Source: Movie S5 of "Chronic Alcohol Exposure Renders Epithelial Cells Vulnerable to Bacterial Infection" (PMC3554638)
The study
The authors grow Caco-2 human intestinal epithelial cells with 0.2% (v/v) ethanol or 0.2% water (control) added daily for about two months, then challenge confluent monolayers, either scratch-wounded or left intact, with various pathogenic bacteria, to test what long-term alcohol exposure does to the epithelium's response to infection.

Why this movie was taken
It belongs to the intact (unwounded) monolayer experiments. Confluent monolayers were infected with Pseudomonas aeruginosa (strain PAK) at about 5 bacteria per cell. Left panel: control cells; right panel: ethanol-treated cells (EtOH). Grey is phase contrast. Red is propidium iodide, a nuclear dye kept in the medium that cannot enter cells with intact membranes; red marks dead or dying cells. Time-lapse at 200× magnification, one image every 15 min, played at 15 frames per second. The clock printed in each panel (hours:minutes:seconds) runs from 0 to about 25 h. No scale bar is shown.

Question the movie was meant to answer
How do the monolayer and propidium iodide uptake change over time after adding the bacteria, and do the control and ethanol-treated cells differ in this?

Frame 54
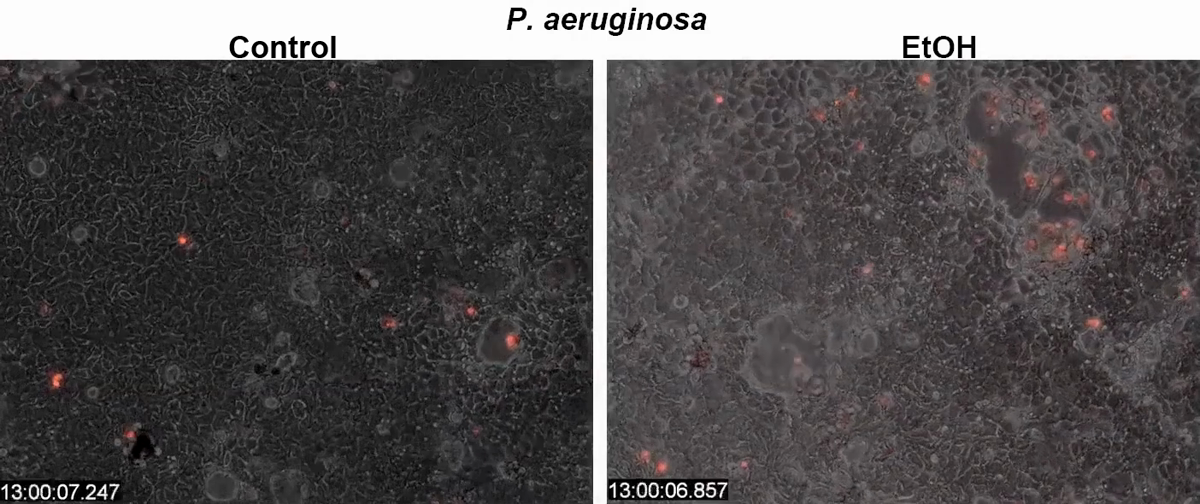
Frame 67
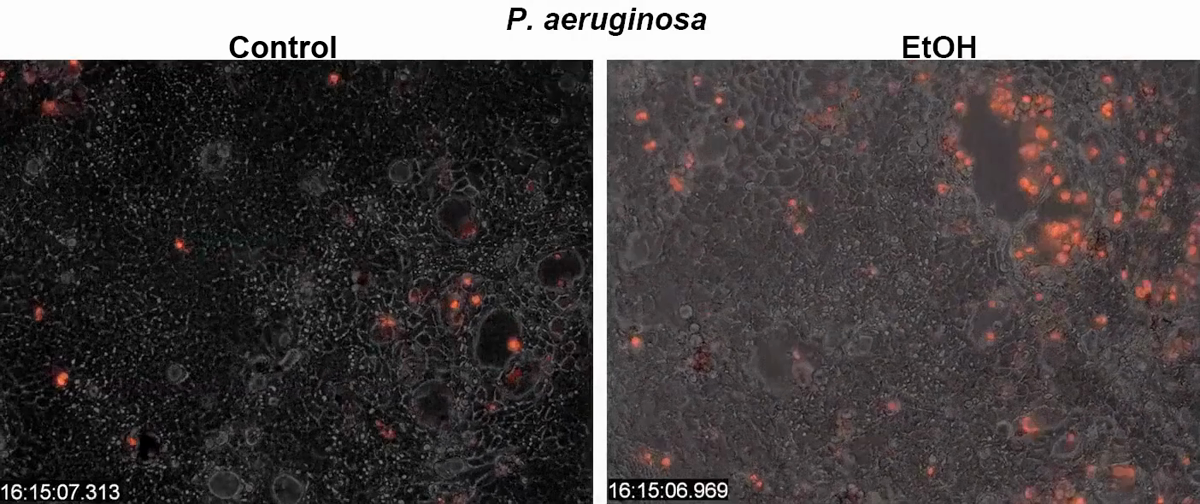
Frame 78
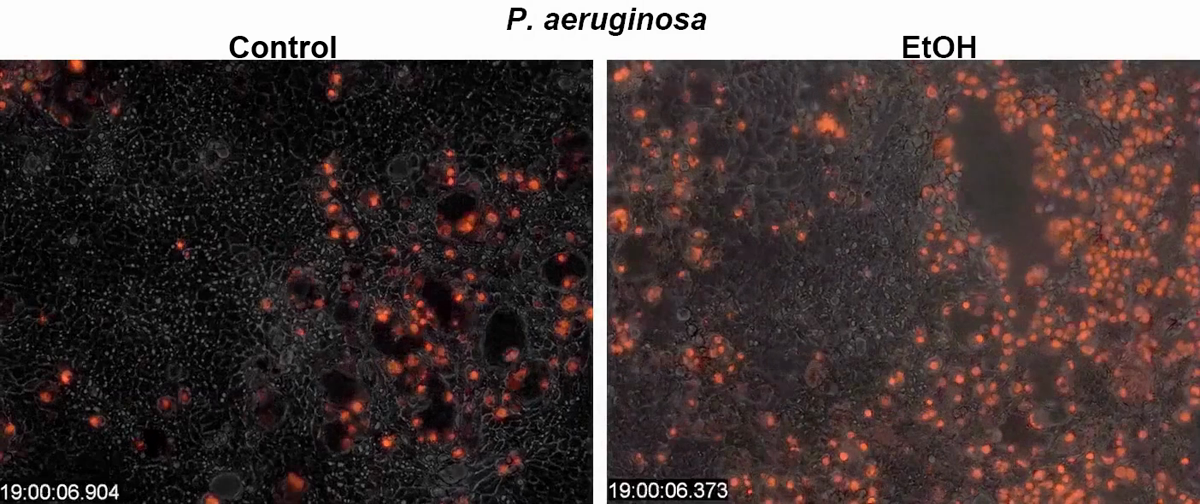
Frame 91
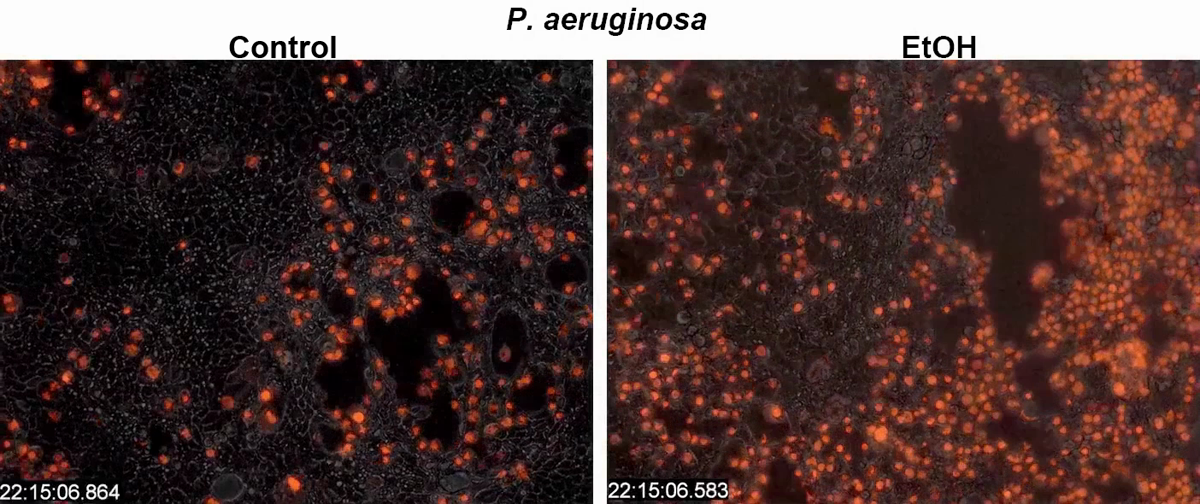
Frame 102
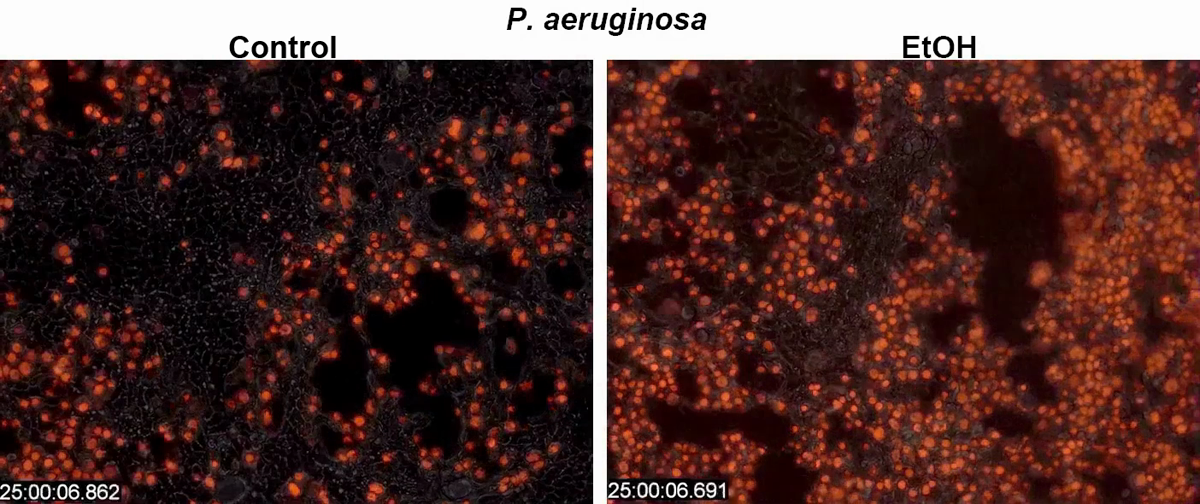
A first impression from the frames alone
The two sheets may fail in different ways: openings dominate in the control, death in place dominates with ethanol. Seen: between about 15:30 and 18:30 the control develops many rounded openings while relatively few nuclei around them are stained. These openings then merge into a breach. Over the same hours the ethanol-treated sheet fills with propidium iodide-positive nuclei that stay packed in the sheet, with only one main gap until late. The notes treat the control as following the same course later, but the balance between cell-free area and stained area looks different. Established: in other cells, P. aeruginosa ExoS and ExoT can disrupt actin and cause rounding and detachment as well as death. Inference: control cells may retract and detach before their membranes fail, whereas ethanol-treated cells may lose membrane integrity first, perhaps because of weaker membranes, less contractility or firmer anchorage. A difference in local bacterial dose or in panel display scaling could also contribute.

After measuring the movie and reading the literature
Alcohol-treated sheet holds more dead cells per hole
In one movie of Pseudomonas-infected gut cells, holes grew at roughly similar rates once damage began, but about twice as many dead cells stayed in place in the alcohol-treated sheet; dead cells usually came before holes in both sheets, so the idea that control cells pull away before dying is not borne out.

The tests that would settle this claim cannot be run here: there is one field per condition, no total nuclear dye and no bacterial count. The order test that could be run went against the interpretation. A confluent gut sheet can fail by opening holes or by dying where it sits. The first reader proposed that control Caco-2 sheets mainly do the first, and long-term ethanol sheets the second, when infected with P. aeruginosa PAK.

Seen: the control develops several rounded openings that merge, and the ethanol sheet fills with stained nuclei around one main gap. But ethanol has more open area throughout (3.5% v 1.1% at frame 76; 13.2% v 11.5% at the end), and first opens with only 4 stained nuclei against 37 in the control. In the stated window the two panels lie on nearly the same curve of gap against stained nuclei (2.1% each at 100).

Later they part. At 200 nuclei the control has 7.9% gap against 3.5%, although a fixed high cutoff removes this. Locally it is clearer: at 25 nuclei per tile, median gap is 12.2% in 6 control tiles and 0.0% in 11 ethanol tiles. Older damage in the control does not explain it: six hours after 50 nuclei, control has 276 nuclei and 11.4% gap, ethanol 382 and 7.6%. I had first read this as one shared course and have withdrawn that.

Does the control retract before it dies? Mostly not, by this measure: stained nuclei precede the gap in 10 of 12 control and 11 of 12 ethanol tiles. Staining hugs control gap rims, but is uniform in ethanol by frame 84. My reading (inference, about 60%) is that openings grow at broadly similar rates, while death spreads faster with ethanol, as the paper's PI plot shows. A true difference in retraction remains possible.

Other movies do not give a rule. Listeria shows the contrast strongly (control up to 44% open at 20 nuclei; ethanol 25% at 392). S. aureus is reversed. Uninfected sheets do not breach. In the paper, PAK wounds widen more with ethanol and Listeria wounds do not differ (Fig 3B, 3H), and denuded areas at 5 h of PAK are larger with ethanol (Fig 2C); all weigh against firmer anchorage.

The paper plots only PI (Fig 4). Focal spreading retraction by P. aeruginosa is known in endothelium, and toxin-driven loss of viable Caco-2 cells is known. What is left is a late difference in ratio, in one field, with cause untested.

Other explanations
1. True change of failure mode with PAK (control retracts or sheds; ethanol cells stay anchored and die). For: tile and age-aligned results; Listeria S7, control 44% open at 20 nuclei, ethanol 25% open at 392 (the f41 control outline includes some blurred area, so 44% is an upper value; direction holds at lower cutoffs). Against: order test; earlier opening with ethanol; S. aureus reversed; the paper's PAK wounds widen MORE with ethanol and Listeria wounds do not differ (Fig 3B, 3H), which argues against firmer anchorage or weaker contractility. About 20%.

2. One identical course, ethanol simply ahead. For: curves coincide up to about 100 nuclei. Against: age alignment and tiles show divergence. This was my first reading and I lowered it: about 10%.

3. Display scaling or haze. For: ethanol red-blue median 47 v 8; fixed cutoff 90 removes the difference. Against: panel-scaled cutoffs restore it. Contributes; about 10% as sole cause.

4. Fluid-filled domes counted as openings. Domes exist also uninfected, and one control oval keeps a rim. Large merged areas are irregular and persist. A minority.

5. Uneven bacterial dose: damage is one-sided in both panels; bacteria not measurable. Could underlie 1 or the main explanation.

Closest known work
Nearest: PMC3554638 (source, opened). Same movie; reports more PI and larger denuded areas with ethanol. What is left as new is only the ratio: less open area per dead cell late on with ethanol, in one field.

PMC3953407 (opened, passages): P. aeruginosa T3SS-dependent retraction of endothelium that begins at specific points and propagates. Same: focal spreading openings. Differs: endothelium, no ethanol.

PMC8402498 (opened, passages): E. coli haemolysin causes focal leaks and detachment of viable Caco-2 cells. Same cell line and opening without prior death; different agent, no ethanol.

PMC4447348 (abstract opening only): ExoT disrupts focal adhesions and causes anoikis-like death. PMC8853526 (abstract opening only): ExoS delays lytic death. Leads, not tests.

Seven searches found no comparison of hole area with dead cells after long-term ethanol.

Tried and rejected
- My first conclusion, that both sheets follow one curve with ethanol ahead, did not survive age alignment and tiles.
- Raw texture gaps include early domes (control 4.1% at f16); only persistent gaps were used.
- PI before opening, pixel by pixel: 30% of control gap pixels v 19% of neighbours; ethanol 45% v 41%. Inconclusive.
- Fixed red cutoffs give cutoff-dependent answers.
- S6 gap segmentation fails in late frames (0.000 at f121 with a gap visible), so S6 was judged by eye.
- S7 control counts are too low late, because cells pile into ridges.
- Could not be run: replicate fields, detached-cell counts, bacterial load, exoS/exoT mutants. Tiles within a field are not independent.

